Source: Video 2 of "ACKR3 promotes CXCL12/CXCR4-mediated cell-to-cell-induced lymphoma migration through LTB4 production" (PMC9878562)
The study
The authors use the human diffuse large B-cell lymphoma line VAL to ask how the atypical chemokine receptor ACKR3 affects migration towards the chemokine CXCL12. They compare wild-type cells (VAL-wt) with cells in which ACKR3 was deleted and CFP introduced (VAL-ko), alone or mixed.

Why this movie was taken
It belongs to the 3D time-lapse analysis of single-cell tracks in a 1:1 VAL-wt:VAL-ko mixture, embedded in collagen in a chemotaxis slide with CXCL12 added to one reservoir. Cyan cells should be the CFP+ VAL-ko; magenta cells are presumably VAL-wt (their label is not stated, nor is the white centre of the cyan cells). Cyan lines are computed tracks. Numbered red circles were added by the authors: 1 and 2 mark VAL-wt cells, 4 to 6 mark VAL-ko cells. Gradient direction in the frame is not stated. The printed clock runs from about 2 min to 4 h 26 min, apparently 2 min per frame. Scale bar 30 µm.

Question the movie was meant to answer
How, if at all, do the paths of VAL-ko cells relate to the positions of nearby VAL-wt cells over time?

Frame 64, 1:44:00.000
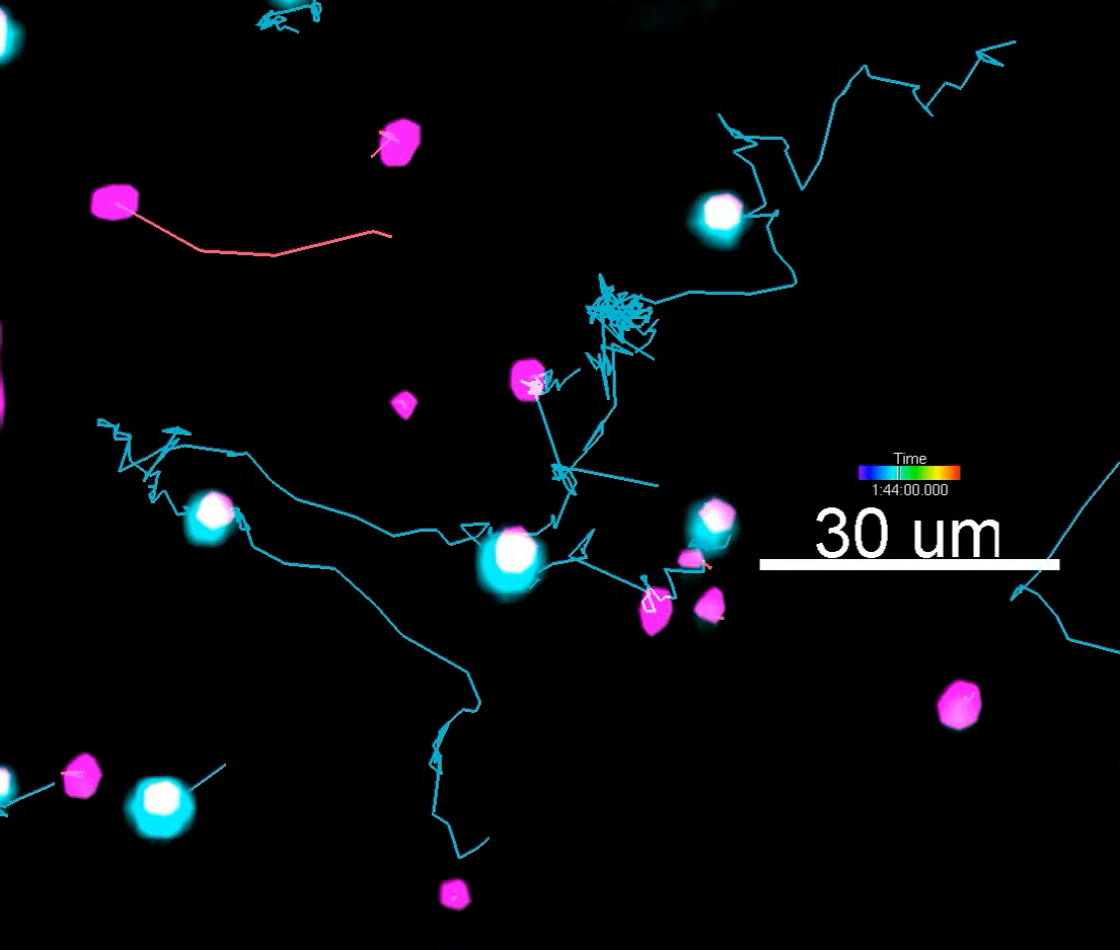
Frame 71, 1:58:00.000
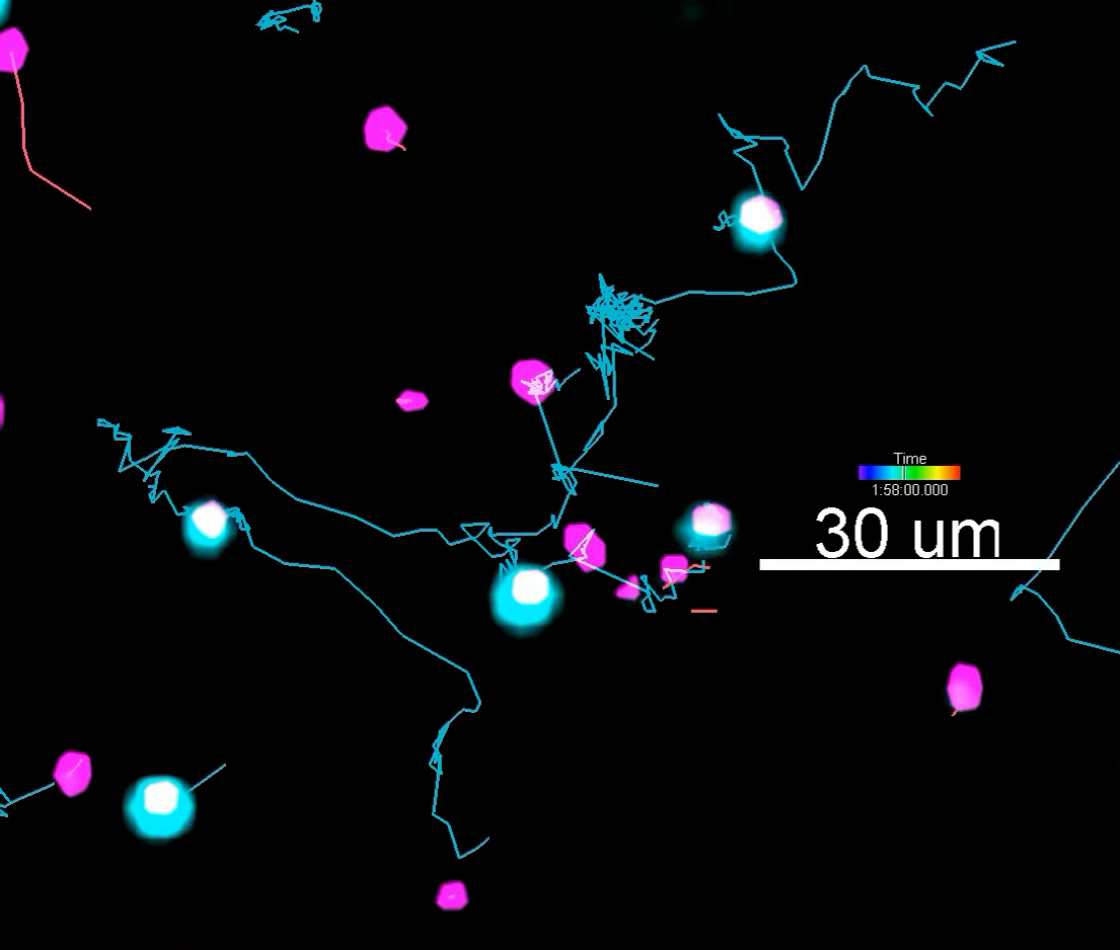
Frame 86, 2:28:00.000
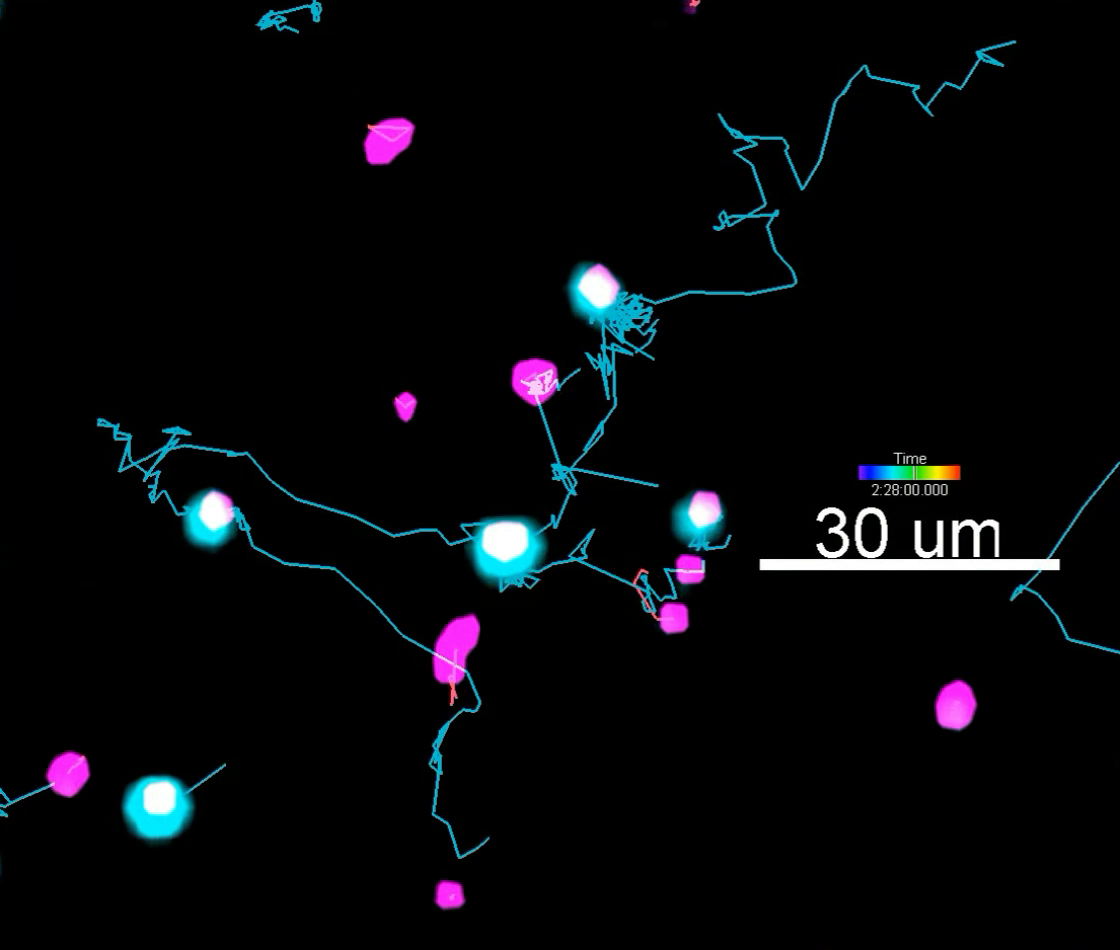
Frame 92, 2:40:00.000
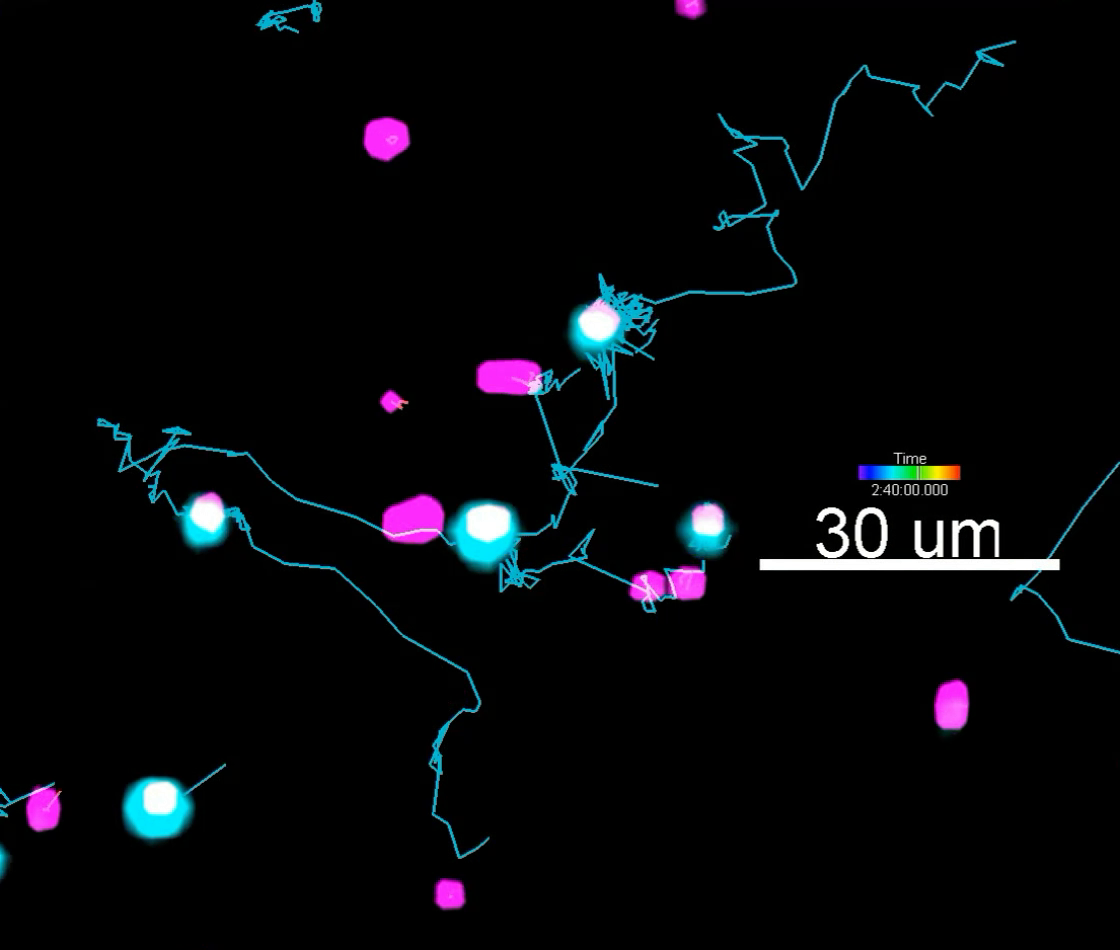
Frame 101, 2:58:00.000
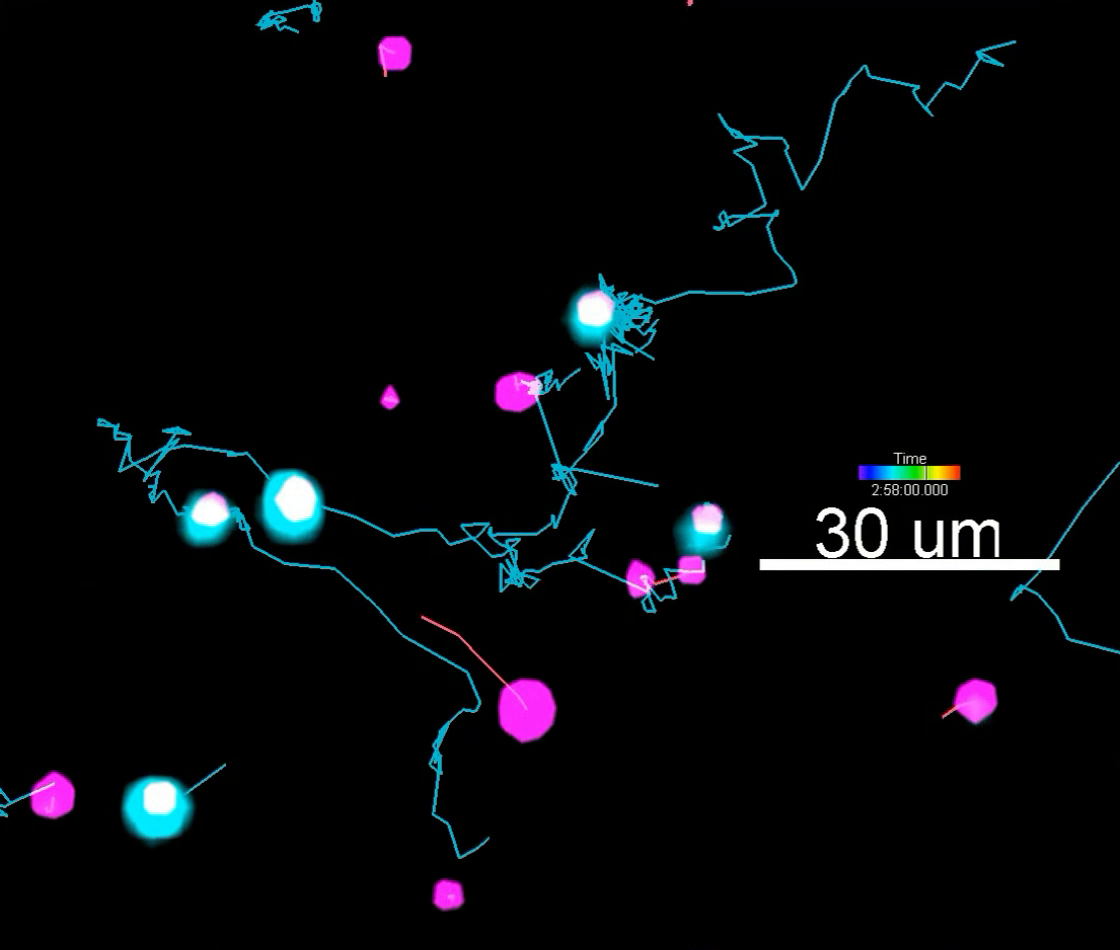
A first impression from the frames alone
A fast VAL-wt cell repeatedly re-engages one VAL-ko cell, so the wild-type cell makes most of the approaches. Seen: the VAL-wt runner settles in the lower cluster by about 1:24. It crosses to VAL-ko 5 by 1:56, stays beside it to 2:04, and is drawn out across it at 2:12. It moves off below by 2:20, turns back by 2:28, overlaps VAL-ko 5 again at 2:36, lies beside it at 2:44, and leaves by 2:54. Elsewhere VAL-wt runners can cover 8-12 µm in 2 min, so staying within roughly 15 µm for about 50 min is unusual. Inference: VAL-wt cells may sense or be retained by VAL-ko cells. One possibility is that cells without ACKR3 leave more CXCL12 locally; a shared matrix pocket is another. This reverses the direction of attraction the question assumes. Caveat: identity across the 2:28-2:30 jump is inferred.

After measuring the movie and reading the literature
One wild-type lymphoma cell contacts a knockout twice
In one movie a fast wild-type lymphoma cell comes up against the same knockout cell twice and does most of the moving, but a single return is within chance; retracing it showed that part of the printed 'knockout' track lines follows this wild-type cell.

What cannot be shown comes first. The reading 'wild-type cells are drawn to knockout cells' needs many scored approaches, a depth check and proof of identity at one jump. Only chance models and a three-movie dwell test could be run, and they do not support it.

What is seen: a fast wild-type (wt) cell leaves the lower cluster at frame 68, lies beside VAL-ko 5 from 69, overlaps it at 76-77, withdraws to 13.6 um at 85, is back within 3.1 um at 90 and leaves after 97. In 2 of 2 close approaches it does most of the moving (-4.4 against -2.0 um; -11.0 against +0.5). At other times the ko cell does the closing (52-57, 93-97). 'Repeatedly' is too strong: there is 1 return, in 1 pair, across an 11.6 um jump where the authors' track stops. It is probably, not certainly, the same cell.

Chance: a random walk with the cell's own steps returns in 18% of trials and stays as long in 7%; both occur in 4%, for an event picked by eye. Nearly a third of grid points it visited are also revisited. Fast wt cells are not significantly enriched near ko cells in any of 3 movies (p 0.095, 0.29, 0.28). Against my reading, median speeds of the two cells are almost equal, and wt steps are shorter near ko cells in 2 of 3 movies. The direction proposed by the authors is not reversed: on parting, VAL-ko 5 passes 0.3 um from the runner's last pause point and travels 26 um, as the paper describes.

A by-product is better supported. Cyan tracks are labelled VAL-ko in Fig. S3, yet the CFP-negative runner is on a cyan line in 24 of 24 measured frames of 51-75, and 15 of 16 of its steps follow the drawn edges in order (visible). It is off the line afterwards. In Movie 1, 2 of 12 wt tracks do the same (13 of 13 and 10 of 10 frames); in Movie 2, 1 of 24. So 3 of 36 wt tracks are partly drawn as knockout path. Merging on contact in the shared magenta channel is a possible, untested cause. Such errors are known: PMC6049032. Effect on Figure 4 is unknown.

Verdict: a real but single encounter within chance, attraction unproven, and a local track-labelling discrepancy in two movies that the raw data could settle.

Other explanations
1. wt cells sense or are retained by ko cells, e.g. via unscavenged CXCL12 (about 10%). For: turn-back at 85-87, 56 min <15 um, joint P=0.039, shorter steps near ko. Against: n=1, no significant enrichment in 3 movies, wt leaves fast; cue not measurable here.
2. Two-way coupling, e.g. LTB4 (about 10%). For: both part after 97; VAL-ko 5 passes 0.3 um (frame 98) from where the runner paused at 93-95 and moves 26 um by 104, as the authors describe. Against: n=1; already side by side.
3. Shared matrix pocket or path (10%). For: one small area used by both. Not testable: no collagen channel.
4. Different wt cell after 86 (about 15%, cuts across the others). For: 11.6 um jump, track break, area halves. Against: one object vanishes as the other appears, no other large source in plane, area recovers.
5. Separated in depth (10-20%, also cuts across). For: projection, no z. Against: bridging and deformation at 69, 76-79, 88-91.
6. Repeated or spliced frames: rejected for 66-103; only frames 1-6 and 21-25 are near-static.
For the track finding: coincidental crossing rejected (edges followed in order); a CFP-dim ko cell is unlikely (ring 0-1), but a CFP-negative ko escapee cannot be excluded from images.

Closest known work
Nearest for the interaction: PMC9878562 (opened; source): same cells; ko following wt. Left as new: one wt cell returning to one ko cell, n=1, within chance.
Nearest for the track problem: PMC6049032 (opened): lists 'cells merged in a single object, track interrupted or switched' for close cells of the same colour, in intravital leukocyte movies. Left as new: only that it is visible in Movies 1 and 2 of this paper.
PMC8534096 (opened): lymphoma-T-cell contact durations of minutes in tissue; similar contact scoring, different cells, no ACKR3.
PMC5689594 (opened in part): origin of the CFP+ VAL-ko cells; no 3D contact analysis in the passages read.
PMC6529557, PMC5489682 (abstracts only): ACKR3-shaped CXCL12 guidance; LTB4-driven T-cell recruitment; possible cues only.

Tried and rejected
Duplicate frames in the window: none. wt enrichment near ko cells in 3 movies: not significant at 8 or 15 um (its linker has a 9 um cap, so it cannot judge the 11.6 um step). Coincidental line crossing: rejected by edge-order test, 15/16, 7/7 and 8/8 edges against shuffled 0.43, 0.44, 0.58. An earlier automatic scan did not flag the runner in the main movie at a 30% whole-track threshold, because it is on the line only for part of its track; the longest-run test found it at frames 52-68, but its on-line extent there is only 4.4 um; frames 70-75 rest on hand-assembled linking. Line connectivity: runner and VAL-ko 5 share a drawn component, as do Movie 1 frames 12-24 and the box at ko 3, but 28-37 does not; a 2D crossing can also join lines. First clock montage was miscropped.

